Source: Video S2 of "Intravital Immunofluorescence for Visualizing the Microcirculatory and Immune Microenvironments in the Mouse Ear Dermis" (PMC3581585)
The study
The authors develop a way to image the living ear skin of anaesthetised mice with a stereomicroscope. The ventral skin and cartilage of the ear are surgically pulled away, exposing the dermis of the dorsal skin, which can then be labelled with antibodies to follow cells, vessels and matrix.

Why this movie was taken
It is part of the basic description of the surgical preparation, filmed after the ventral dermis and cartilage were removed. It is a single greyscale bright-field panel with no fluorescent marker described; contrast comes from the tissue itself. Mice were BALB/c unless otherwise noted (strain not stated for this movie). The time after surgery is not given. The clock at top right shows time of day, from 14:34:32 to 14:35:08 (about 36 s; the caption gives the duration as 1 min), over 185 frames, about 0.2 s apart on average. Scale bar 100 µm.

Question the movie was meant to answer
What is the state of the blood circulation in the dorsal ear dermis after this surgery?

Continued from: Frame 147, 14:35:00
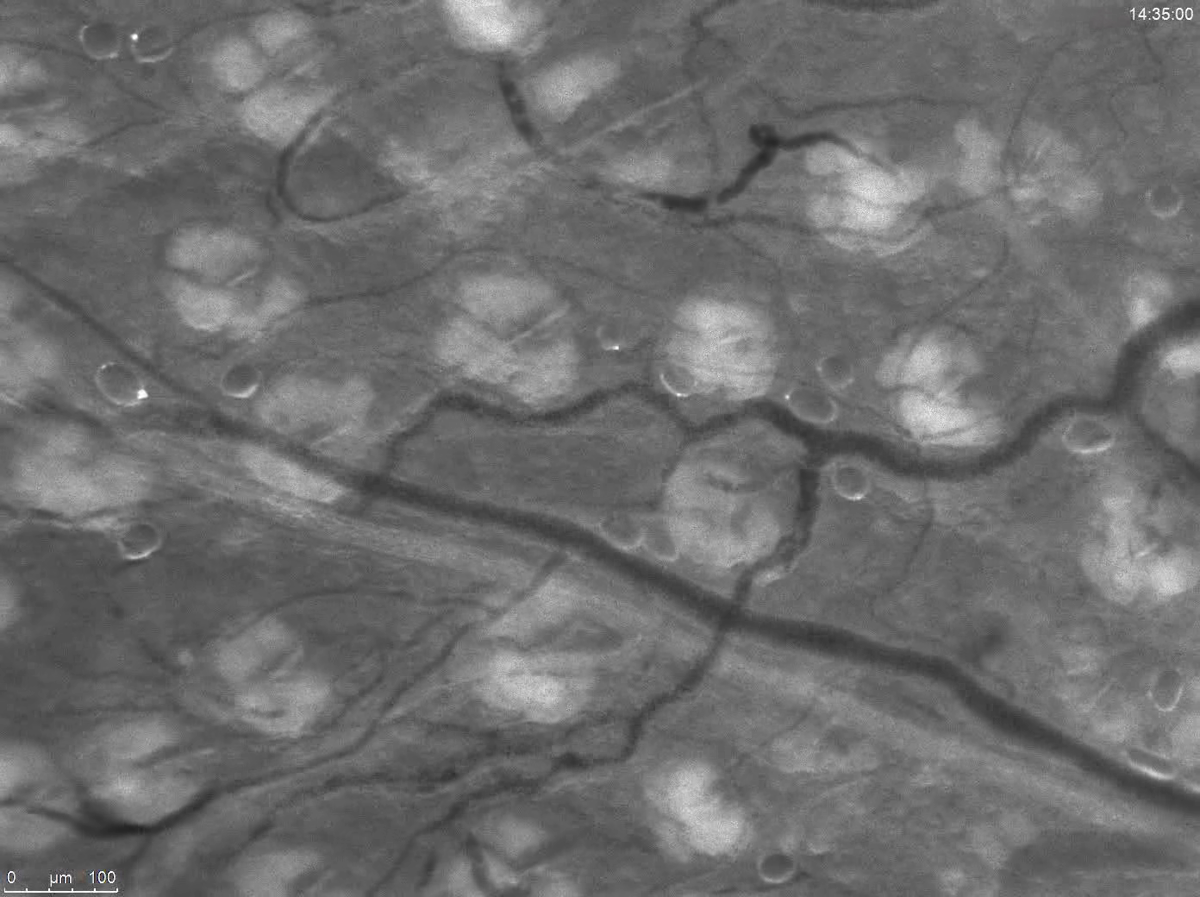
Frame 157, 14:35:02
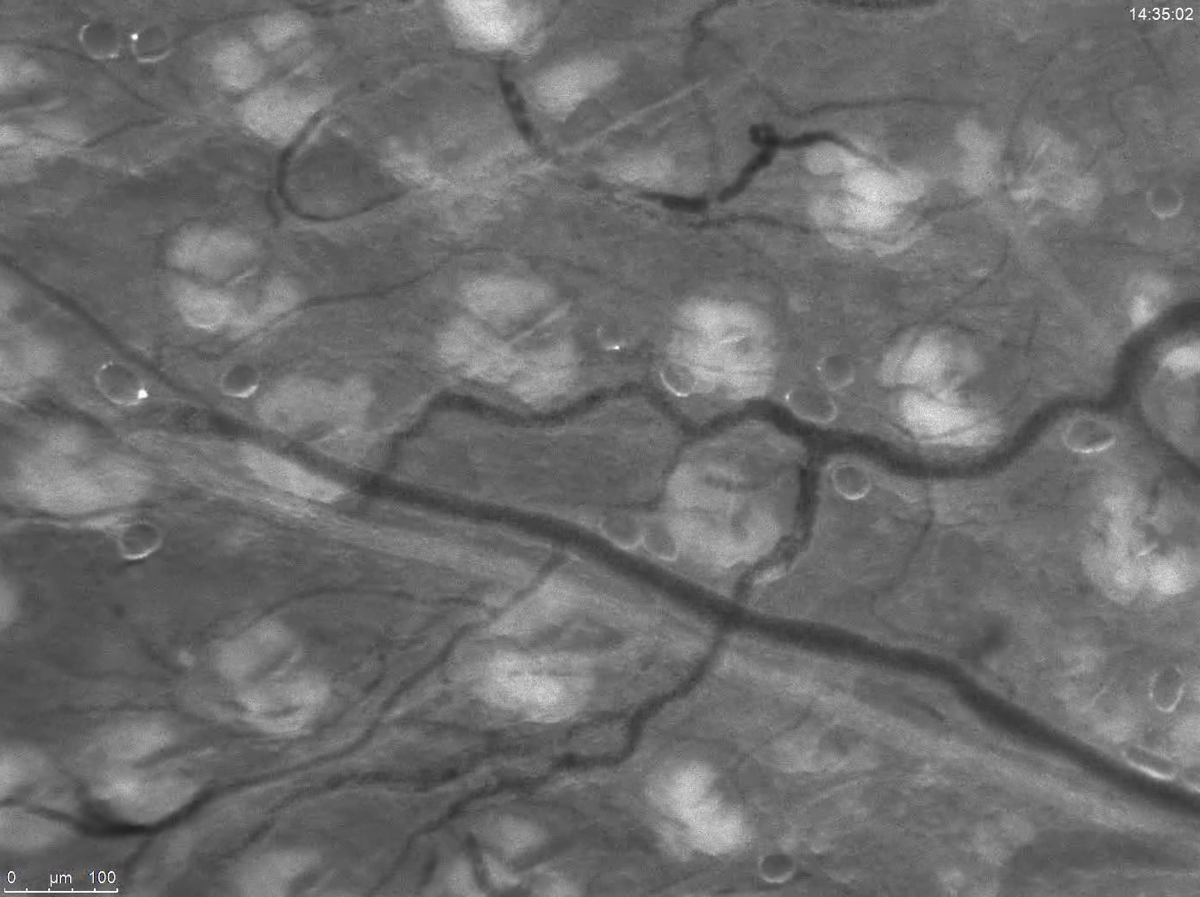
The upper limb of the small loop beyond the straight trunk is now filled with red cells along almost its whole length, and its column reaches the branch. The far part of the cross-link has darkened too. Red cells have thus returned to a path that was nearly cell-free for several seconds, by filling from the far end and not from the branch. In the vessel skirting the follicle unit at the narrow end of the straight trunk, the new plasma stretch advances toward the fibrous band at about 15-20 µm/s. An arched vessel beneath the branch's continuation begins to darken near its origin.

Both trunks and the branch meeting or crossing the straight one hold their width, with no visible spasm or leak by about 30 s. The knot in the very dark upper vessel has a paler centre, as it has throughout, so it is probably a tight vessel loop. Overlapping blood columns would add to its darkness, but the absence of movement there still favours stasis.

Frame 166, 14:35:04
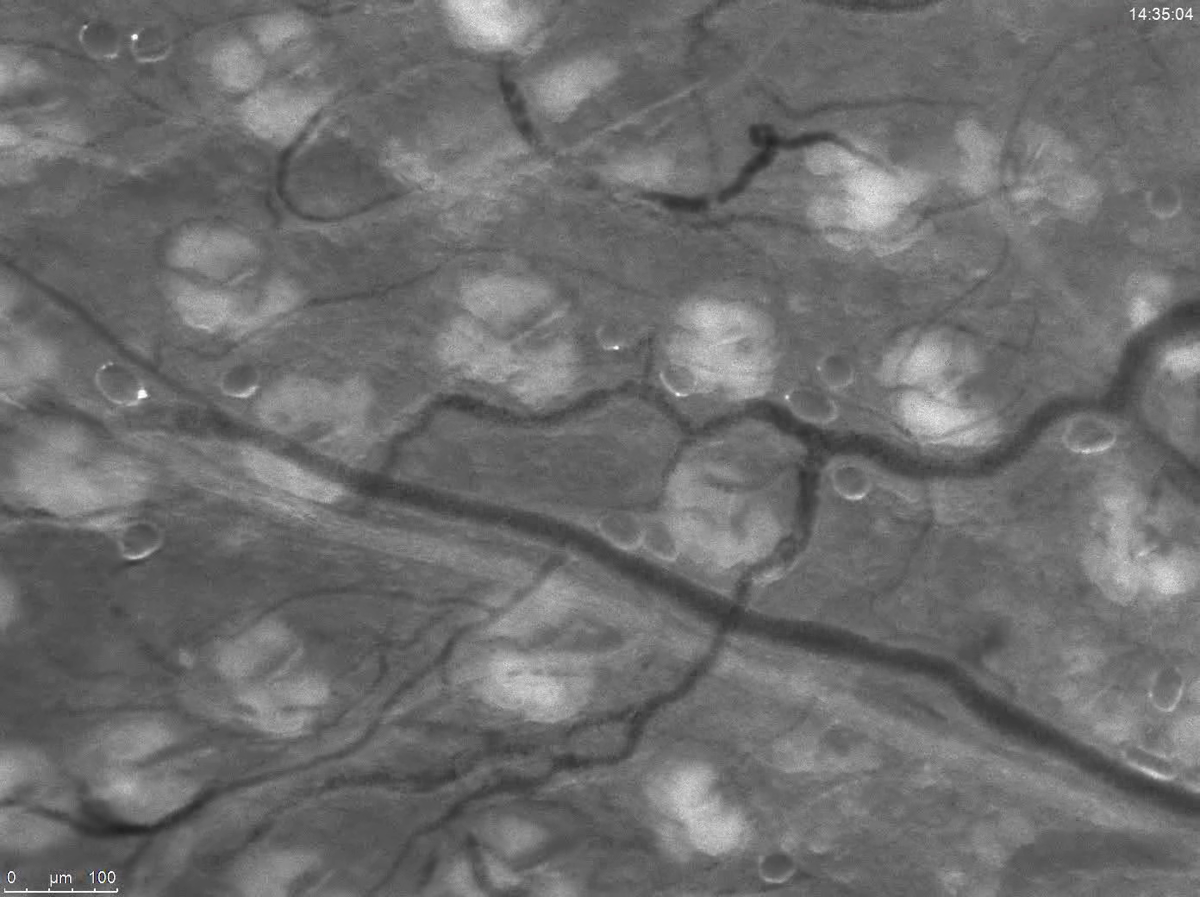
Red cells spread into another fine path: the arched vessel beneath the branch's continuation darkens over these 2 s, starting near its origin, with the filled front advancing at roughly 10-15 µm/s. Its outline was traceable before, so this is a return of red cells to an existing vessel, not a new one. The upper limb of the small loop above it reaches its darkest. Both changes follow the reversed filling of the loop, and one shift in local pressure could explain them, though that is a guess.

A short stub above the wavy trunk also becomes clearly darker, while the thin branch below the wavy trunk stays much the same. Independent changes like these fit uneven red-cell content in near-capillary vessels better than a common change in focus.

The wavy trunk, its branch beside the follicle unit and the straight trunk hold their width, so there is still no visible spasm or leak about 32 s in. The very dark upper vessel keeps its knot, lower block and bends with no clearing.

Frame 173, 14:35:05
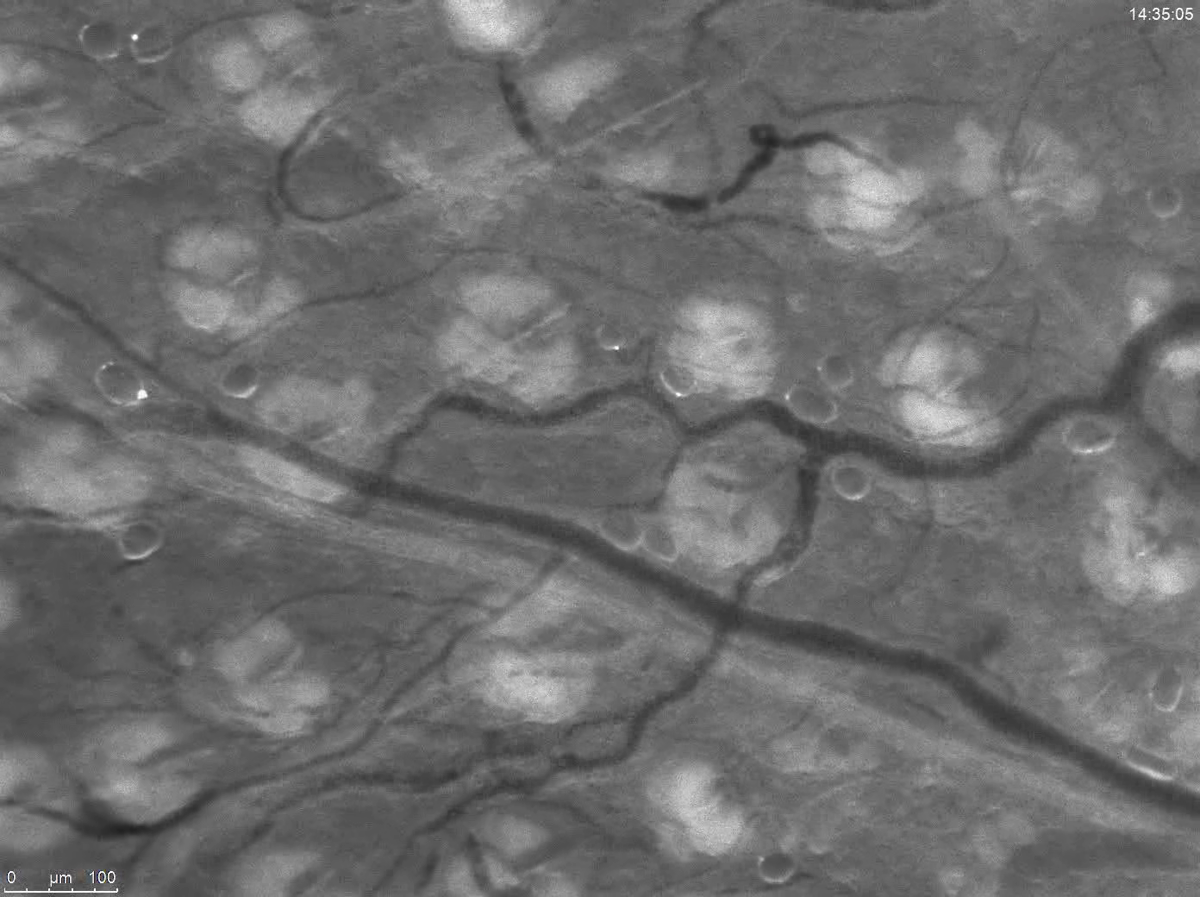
The arched vessel beneath the branch's continuation goes on filling: the dark red-cell front reaches its far side during this second, and the whole arch is now easy to follow. The upper limb of the small loop stays red-cell-rich beside it. In the vessel skirting the follicle unit at the narrow end of the straight trunk, the plasma stretch continues toward the fibrous band. The thin branch below the wavy trunk pales slightly while its course stays fixed; a plasma-rich stretch could do this, but the change is small.

The wavy trunk, its branch beside the follicle unit and the straight trunk hold their width, with no visible spasm or leak about 33 s in. Their contents continue to flicker, consistent with flow too fast to follow at about five images per second.

The very dark upper vessel keeps its knot, lower block and bends, so the packed red cells there show no visible clearing while vessels nearby exchange their contents within seconds.

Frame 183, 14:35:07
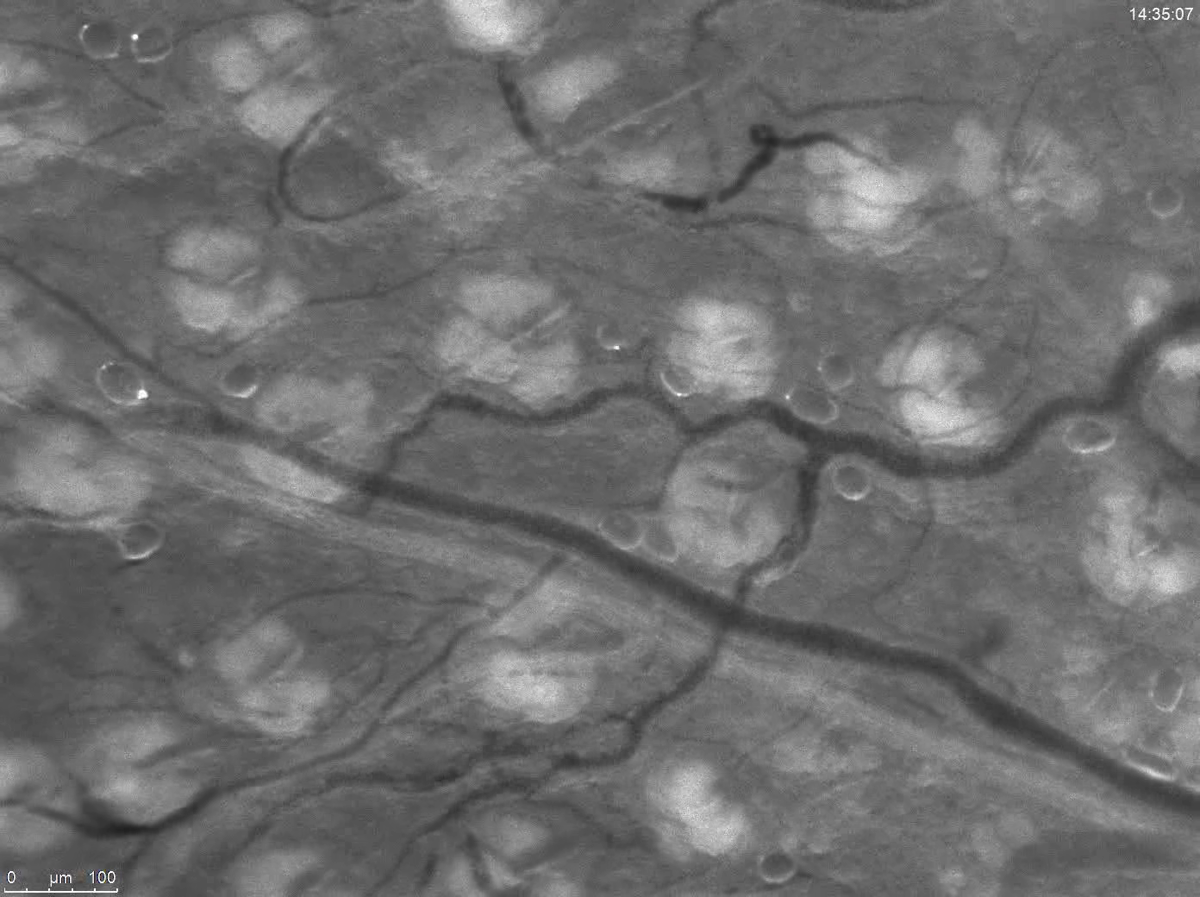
The fine vessels keep exchanging red cells and plasma while the very dark upper vessel does not. In the vessel skirting the follicle unit at the narrow end of the straight trunk, the pale plasma stretch that entered several seconds ago has now travelled more than 100 µm toward the fibrous band, about 16 µm/s. The arched vessel beneath the branch's continuation stays filled, while the loop limb above it begins to lose some of its darkness. Red-cell content in these side paths therefore rises and falls over seconds, with flow continuing.

In the very dark upper vessel, the pale break between the lower block and the segment climbing toward the knot is in the same place and equally strong. It has not opened or moved, so it gives no sign of shifting blood; stationary packed red cells, with plasma or a dip out of focus at the break, remain the better reading.

The wavy trunk, the straight trunk and their side branches keep their width, with no visible spasm or leak about 35 s in.

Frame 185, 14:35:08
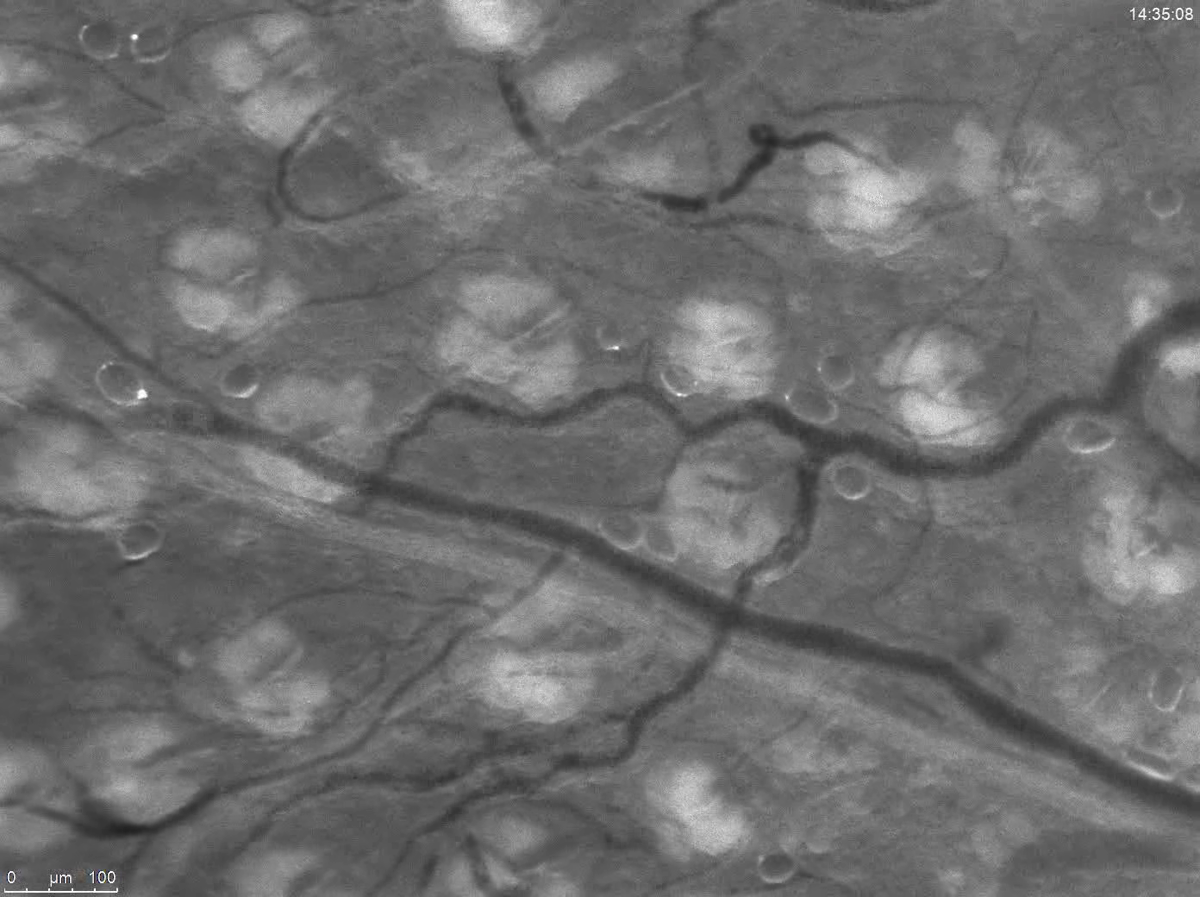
The dermal circulation ends the movie filled, with steady tone, and with blood moving in much of the network: over about 36 s the wavy trunk, the straight trunk and the branch beside the follicle unit show no visible spasm, leak or lasting loss of blood. The last moments add no clear event.

Red-cell groups and plasma gaps have been seen travelling through fine vessels at about 5-20 µm/s in several and some 60-90 µm/s in the capillary beside the knot, so these vessels are perfused, some of them slowly. In the very dark upper vessel, the pale break, lower block and knot are as they were at the start, with no movement inside, so blood there is probably stationary.

The surgery therefore left most vessels filled and flow preserved in at least part of the network, next to a local island of stasis. Whether that island was caused by the operation cannot be told without a view before it. Flow direction in the trunks, and so arteriole or venule identity, stays unresolved.

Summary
In ear dermis, arterioles supply capillaries around hair follicles and glands, and venules drain them. Here haemoglobin absorption makes the red-cell columns dark without a label. From 14:34:32 to 14:35:08 both trunks, about 18-22 µm wide, kept their courses and calibre, with no visible spasm, spreading leak or lasting emptying, while their contents flickered more than the tissue around them.

Red cells and plasma gaps travelled through fine vessels. A plasma stretch crossed about 130 µm of the vessel skirting the follicle unit at the narrow end of the straight trunk between 14:34:35 and 14:34:41, about 20 µm/s, and others followed. Groups crept at about 7-10 µm/s through the capillary under the follicle unit below that trunk, and passed at roughly 60-90 µm/s through the capillary beside the knot. A side link beyond the straight trunk lost its red cells by 14:34:42, took in a brief group, stayed pale until about 14:34:57, then refilled from the opposite end by 14:35:02. The very dark upper vessel did not change inside, and its pale break stayed fixed from first to last.

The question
After surgery the dorsal dermal circulation is filled, intact in calibre and at least partly flowing. Moving plasma gaps and red-cell groups show perfusion directly, and the quick flicker in the trunks supports flow there, though at about five images per second its direction and speed cannot be read. Tracked speeds lie below 100 µm/s, as reported for capillaries and venules in intact mouse ear [PMC6048163], and several are at the slow end.

Perfusion is uneven: the very dark upper segments and the dark loop near them show no internal movement and are probably stagnant, beside flowing capillaries. The smooth converging vessels below the straight trunk gave no traceable flow. Without a view before surgery, neither the stasis nor the slow flow can be assigned to the operation.

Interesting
1. The very dark upper vessel is stationary while a capillary within about 100 µm flows briskly. Its outlet may have been cut or clotted when the ventral tissue was removed, letting red cells pack. Confidence is high for no movement, low for cause. A platelet or fibrin label, plasma dextran and imaging before and after surgery would test this.

2. The side link beyond the straight trunk filled in one direction and later from the other end. Small pressure changes at its two ends, or red cells splitting unequally at forks, could cause this. Confidence is moderate for the reversal, low for the cause. Faster imaging of labelled red cells in both parent vessels would decide.

3. The straight trunk runs beside a pale fibrous band that may be a nerve. Both arteries and veins follow nerves in mouse ear skin [PMC5764985], so this does not identify the vessel. Antibodies to smooth-muscle actin and βIII-tubulin, with high-speed flow direction, would. Whether the branch beside the follicle unit crosses or joins this trunk also stays open; a CD31-labelled depth stack would separate these.

